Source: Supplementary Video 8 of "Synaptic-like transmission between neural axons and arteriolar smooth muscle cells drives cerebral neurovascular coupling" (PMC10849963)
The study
The authors ask how neurons signal to the smooth muscle cells around arterioles in the mouse cerebral cortex, and whether the NMDA receptor subunit GluN1 (gene Grin1) in those muscle cells matters in health and in stroke.

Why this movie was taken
It belongs to the stroke experiments. Anaesthetised mice were imaged live by two-photon microscopy during ischemia made by blocking the middle cerebral artery. Top row: control littermate (Grin1 fl/fl in the paper). Bottom row, 'cKO': Grin1 deleted in arteriolar smooth muscle cells with tamoxifen-inducible SMACreER. Left, images: magenta, Hydrazide 633, labels the elastin of arterioles; green, GCamp6, neural calcium sensor, brighter when calcium rises, used to follow spreading depolarization (SD). Right, plots that fill in as the movie plays: arteriolar diameter change (left axis, blue or orange) and GCamp6 change (right axis, light or dark green) against time during ischemic stroke. The printed clock runs from 00:00 to 04:03 (min:s). Scale bars 20 µm.

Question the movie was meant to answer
How do arteriolar diameter and neural calcium behave over time during ischemia in each genotype, and do the genotypes differ?

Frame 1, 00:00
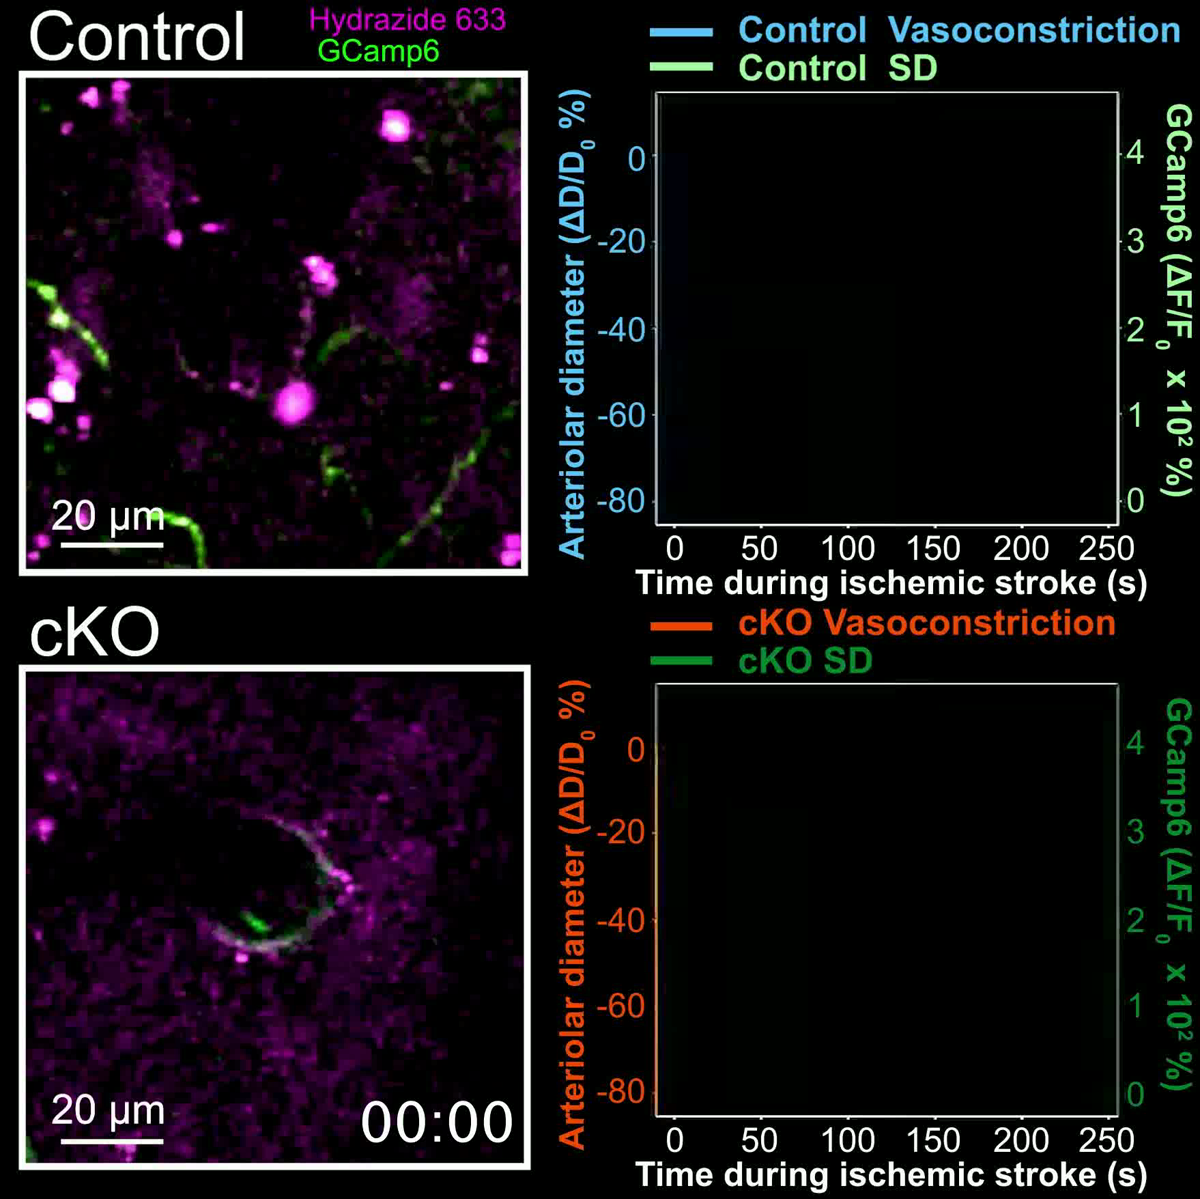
Cortical arterioles set how much blood reaches the surrounding neurons: ring-like smooth muscle cells encircle an elastin layer, and their contraction or relaxation narrows or widens the lumen. In healthy cortex, active neurons usually trigger dilation. In ischemia, energy failure slows the neurons' Na⁺/K⁺ pumps until they depolarize together. This SD floods neurons with calcium and releases potassium and glutamate, and in other stroke work arterioles often constrict around it, cutting flow further. GluN1 is the obligatory NMDA receptor subunit, so deleting it from smooth muscle tests whether glutamate acting directly on these cells contributes to that constriction, while neurons keep their own receptors.

At clock zero, neither cortex shows a tissue-wide calcium surge: GCamp6 in the neuropil is dim, as expected before SD arrives. The cKO arteriole appears open, with Hydrazide-labelled elastin curving around part of a dark lumen about 26 µm wide. The control vessel is harder to trace: faint elastin forms the sides and beaded floor of a similar U, among scattered bright deposits. The thin beaded strands nearby are brightest in the GCamp6 channel, unlike the deposits, so they are probably neurites with high resting signal, although autofluorescence is possible. Both plots are still empty, so this frame gives a starting state, with no genotype difference in response yet.

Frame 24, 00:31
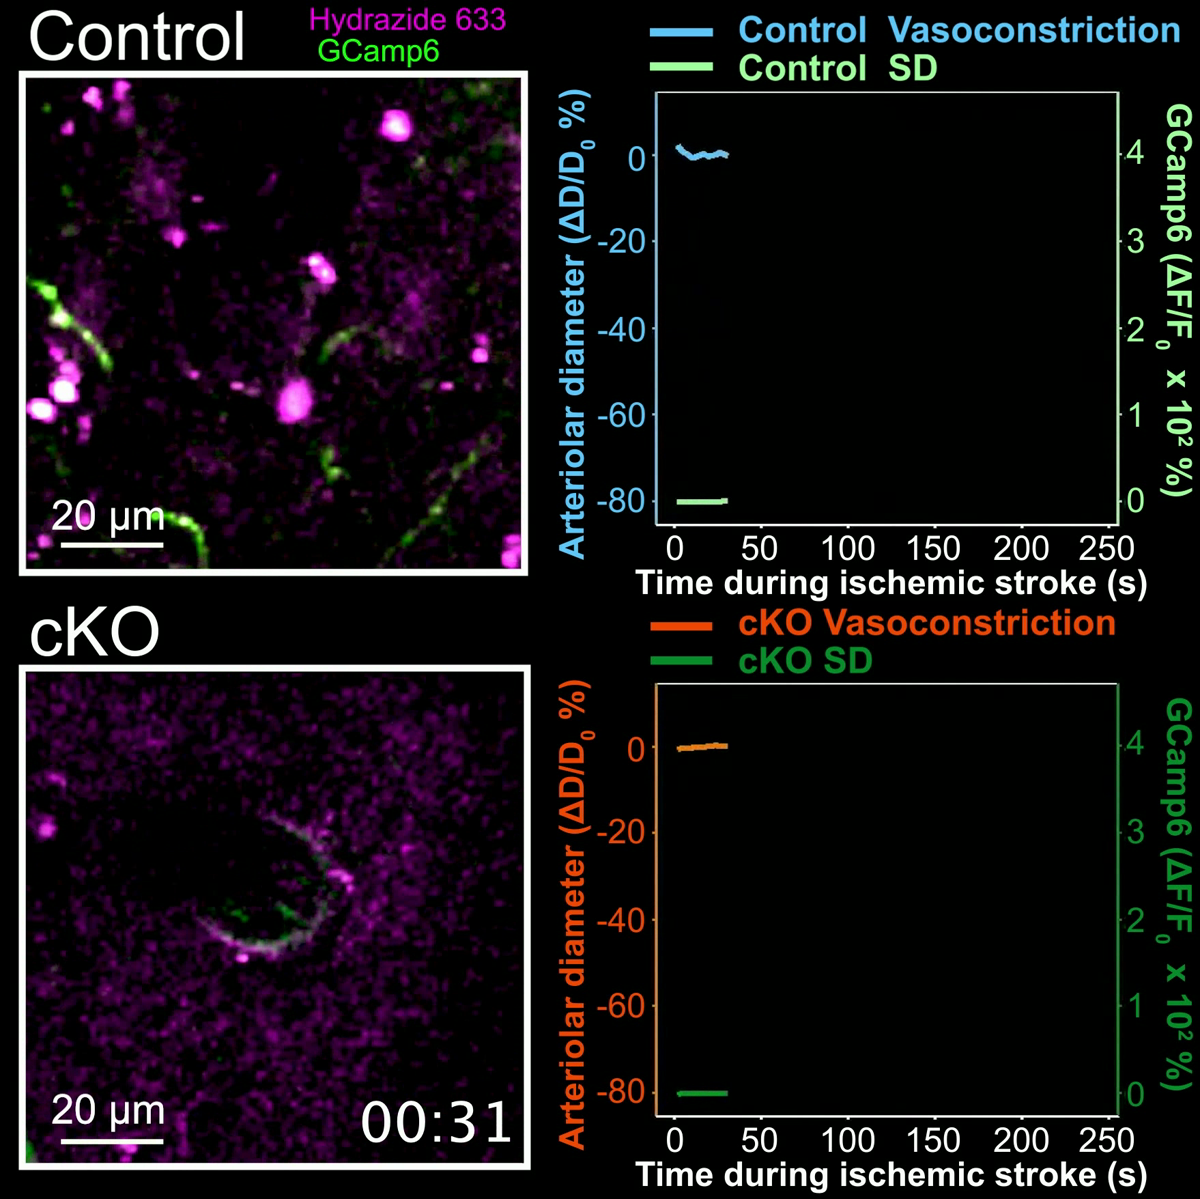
Neurons in both cortices are still holding their ion gradients, and the arteriolar smooth muscle is holding steady tone. Over the first half minute the neural GCamp6 trace stays at zero in each genotype. Control diameter eases from about +2% to its baseline and cKO diameter stays within about 1% of its own, shifts too small to count as constriction or dilation, and the elastin walls stay where they began. In other ischemia models, SD begins only after a delay, while ATP runs down and extracellular potassium creeps up to the threshold for collective depolarization; these neurons are probably in that latent phase, although the movie does not show when flow fell.

The thin strands in the control keep a constant brightness while the calcium trace is flat, as expected of neurites with a high resting signal, so they report no new activity. The small flecks inside the cKO elastin arc come and go without any calcium rise in the surrounding tissue. Without SD, deleting smooth muscle GluN1 makes no visible difference to diameter here, so any later divergence will start from similarly stable vessels.

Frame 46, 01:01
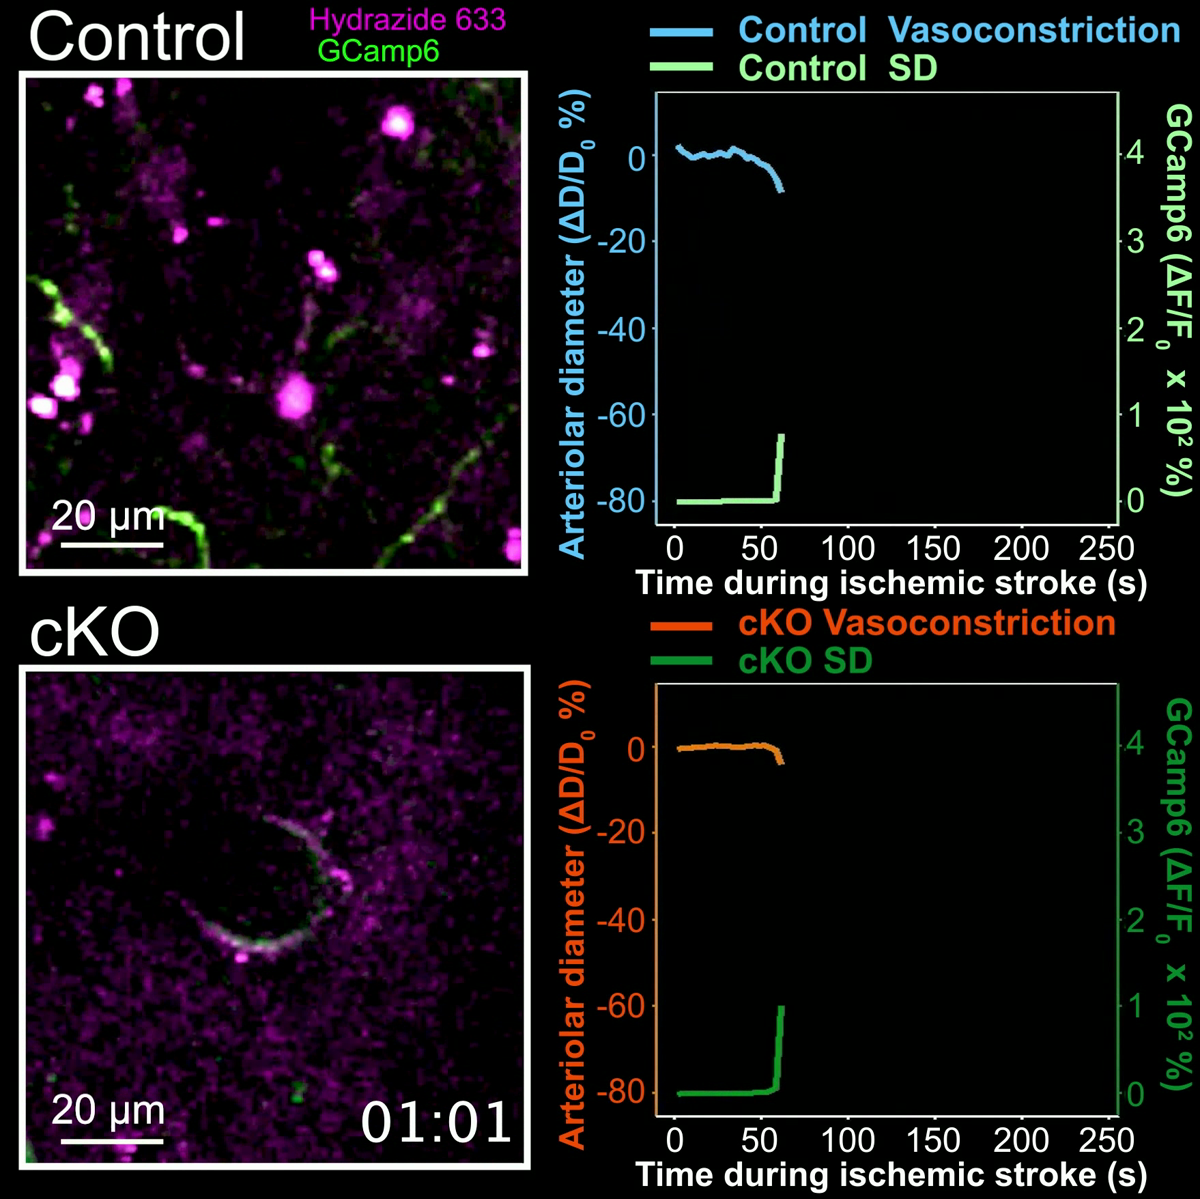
Neurons in both cortices still show low calcium around the arterioles at 01:01, although the plotted traces have already turned sharply upward. GCamp6 reads about 75% above baseline in control and 100% in cKO, yet neuropil brightness in both images is unchanged from the earlier baseline. The traces are therefore probably smoothed over neighbouring time points, or sample tissue the wave has reached first, and they announce an SD not yet visible here. The near-identical onset may reflect alignment of the recordings.

The same caution applies to the vessels. Control diameter drifts down in its trace from about 40–45 s to roughly −8%, and cKO holds until the last few seconds, then dips to about −4%. The elastin walls do not confirm this: the control walls remain about 26 µm apart and the cKO arc keeps its chord of about 25 µm. Smooth muscle in both genotypes is thus still holding its tone as far as the images show. A small early contraction in control from falling pressure, potassium or glutamate cannot be excluded, but smoothing of a later constriction would look the same.

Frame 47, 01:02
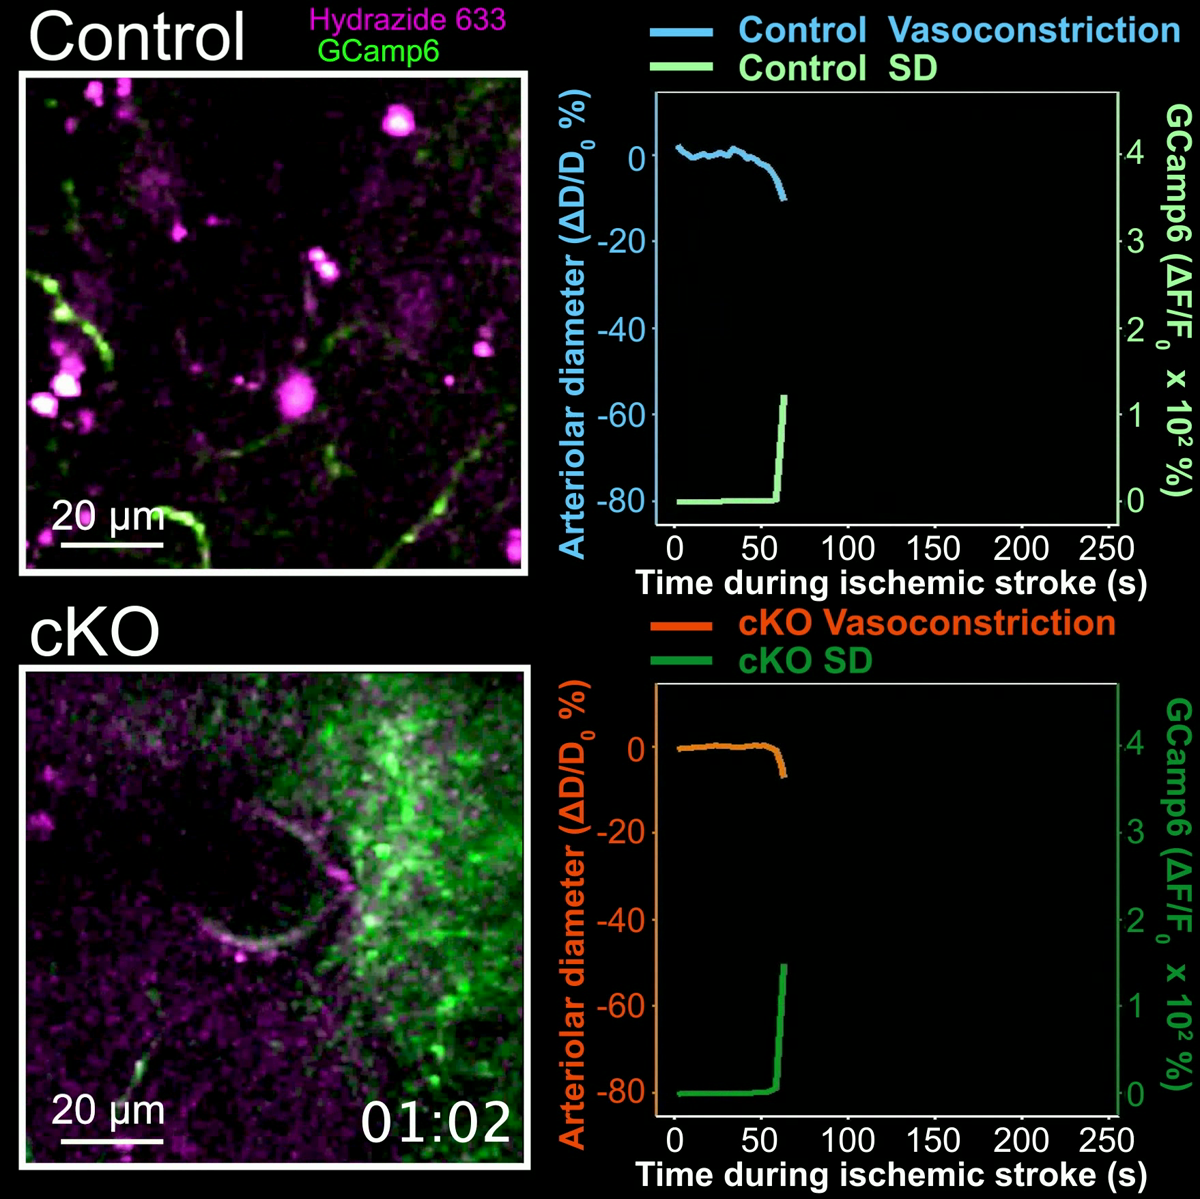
The SD wave is now sweeping through the cKO cortex, with a front sharp enough to see. Neurons on one side of the arteriole have loaded with calcium, so GCamp6 fills the neuropil up to the outer edge of the vessel wall, while most tissue on the far side is still silent. The front covers roughly 35–40 µm in a second or two, consistent with the few millimetres per minute known for SD and with potassium and glutamate recruiting neurons from cell to cell. Neurons with intact receptors therefore still carry the wave when smooth muscle lacks GluN1.

Control neuropil shows no such surge yet, although its trace reads about 120%, so the plotted calcium rise leads the images by a few seconds, as smoothing would make it do.

The plotted diameters fall to about −10% in control and −7% in cKO. The walls have barely followed: the control elastin sides keep their spacing, and the cKO arc has drawn in by no more than about 0.5 µm around a wide lumen. Constriction is therefore not clearly ahead of the wave in either vessel.

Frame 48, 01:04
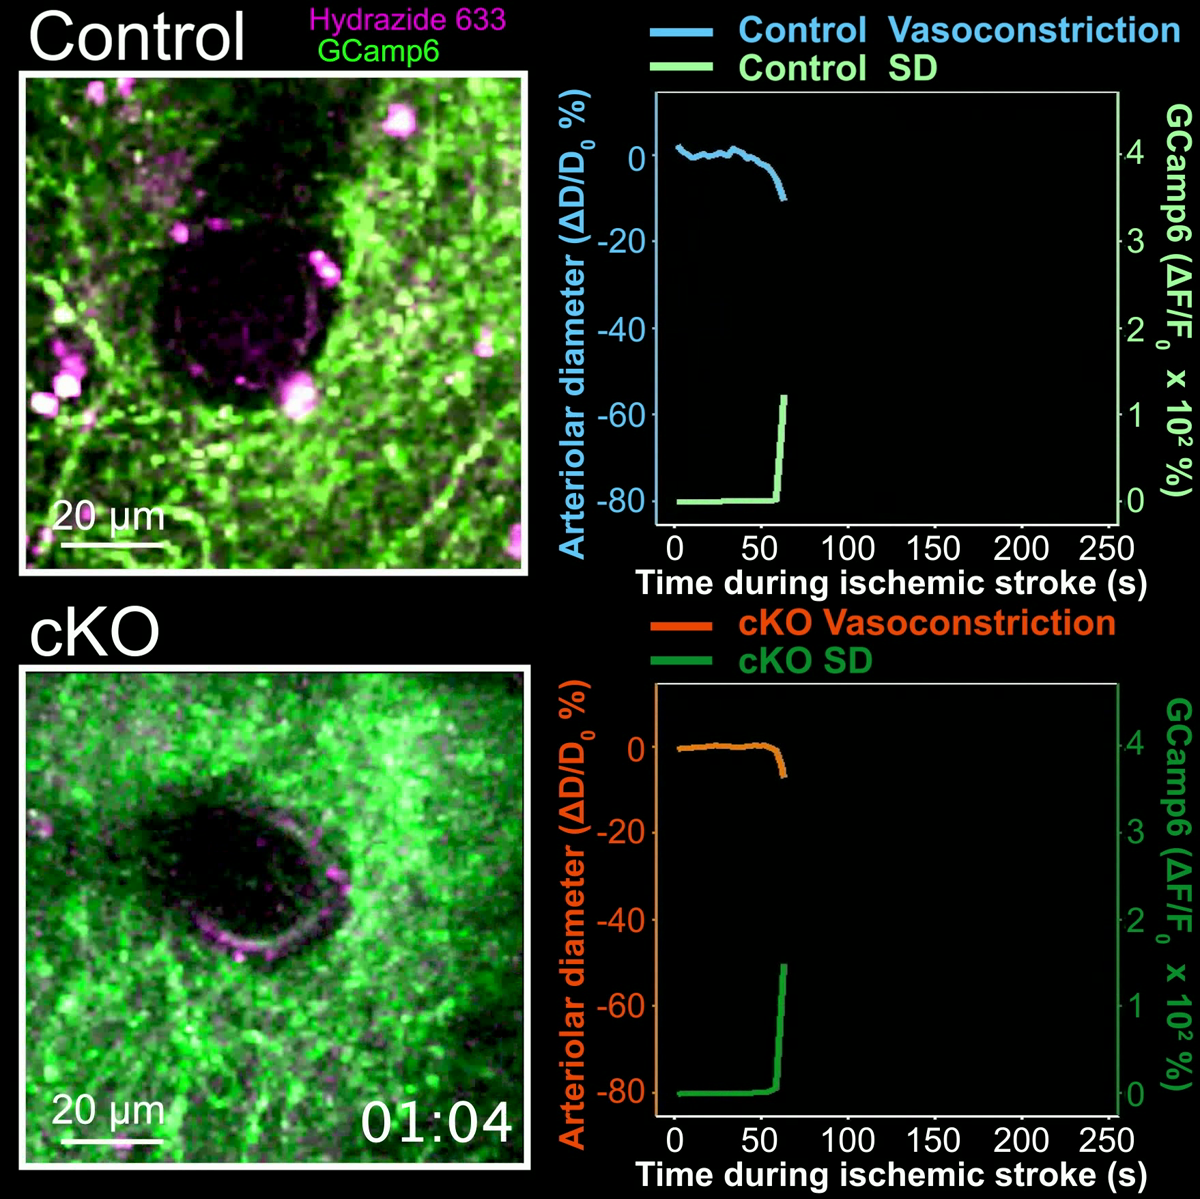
SD has now engulfed the tissue around both arterioles. In control, neurons throughout the field loaded with calcium within about two seconds, too fast to show the wave's direction. In cKO, the front passed the vessel and recruited the formerly silent far side, covering at least 60 µm in that time, about 2 mm/min or more. This fits SD spreading through the neuropil around the vessel, and both genotypes carry it.

The lit neuropil now outlines each arteriole as a dark profile roughly 35–40 µm across, with elastin just inside its edge, so the control vessel is finally clear. The dark rim outside the elastin probably holds smooth muscle and perivascular space; it is dark because the sensor is neural, so it says nothing about muscle calcium.

Both lumens remain wide as potassium and glutamate presumably surge around them. The plotted values have not advanced, so any constriction caused by the wave is still to come.

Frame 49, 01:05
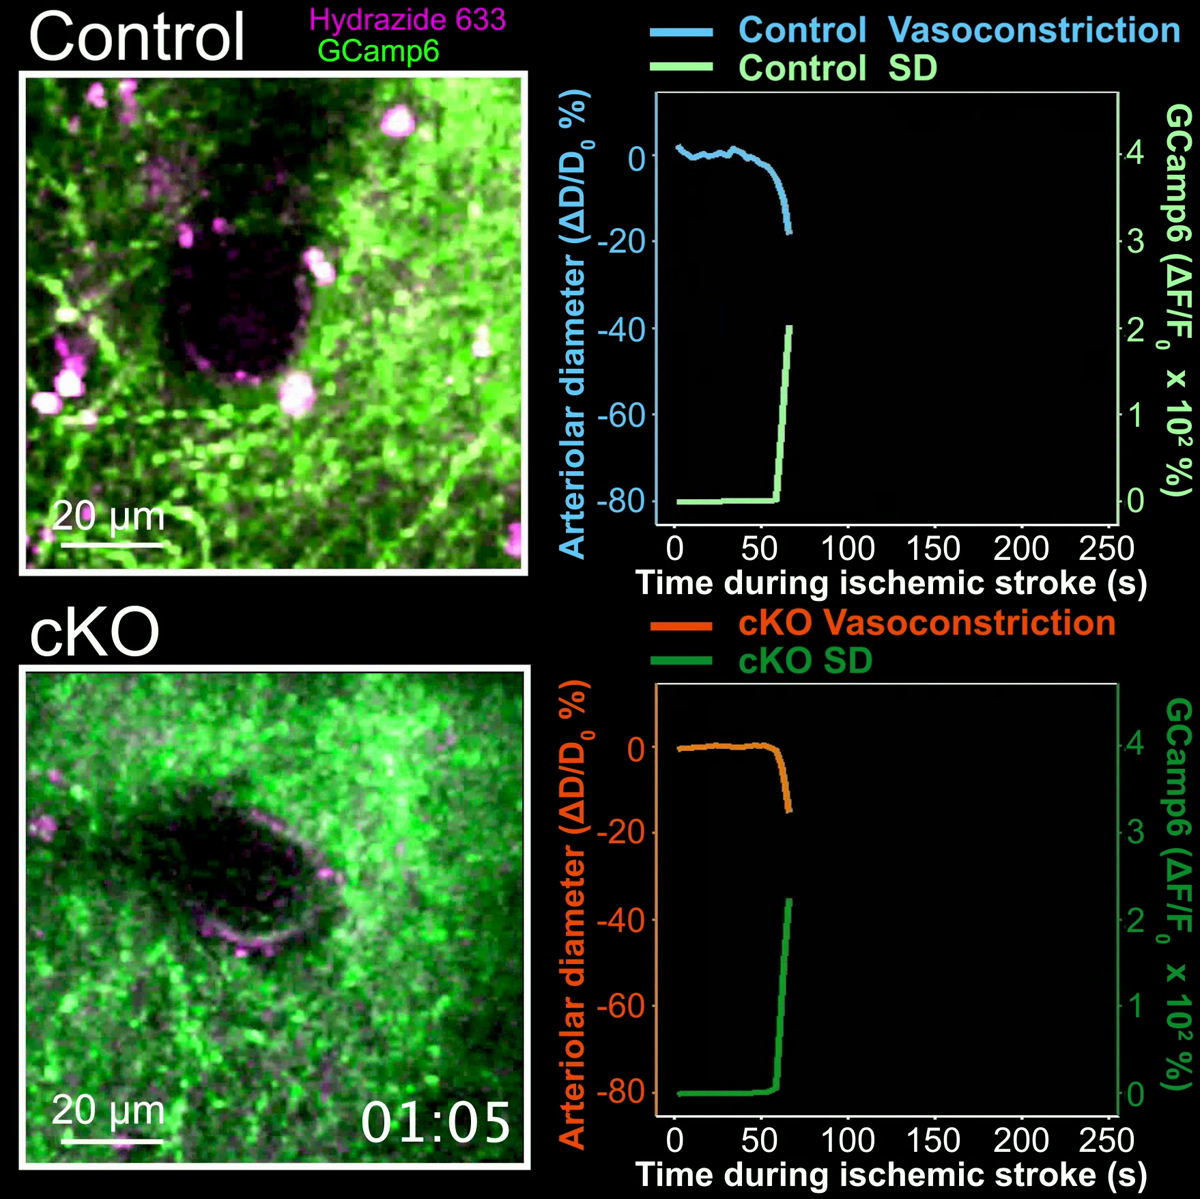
Smooth muscle in both arterioles begins to contract as the SD wave bathes the vessels. Control elastin draws in from both sides, from about 26.5 to 24 µm across, and the cKO chord shrinks from about 24.5 to 23 µm. In the traces both diameters fall about 8 percentage points in this step, to roughly −18% in control and −15% in cKO. Similar narrowing in both vessels suggests that this first movement does not depend mainly on muscle GluN1. Potassium released by depolarizing neurons probably depolarizes the muscle and opens its voltage-gated calcium channels; falling pressure could add passive narrowing.

The tissue outside the control wall moves more than the wall does. The dark rim between elastin and calcium-loaded neuropil, about 4 µm wide a second ago, has nearly closed on one side, so bright neuropil now touches the wall. Swelling of tissue around the vessel could do this: in non-ischemic SD, astrocyte endfeet swell as arterioles start to constrict and may compress the periarteriolar space (PMC6594042).

Neuropil GCamp6 is at or near its brightest in both images, while the smoothed traces, at about 200% and 220%, are still climbing.

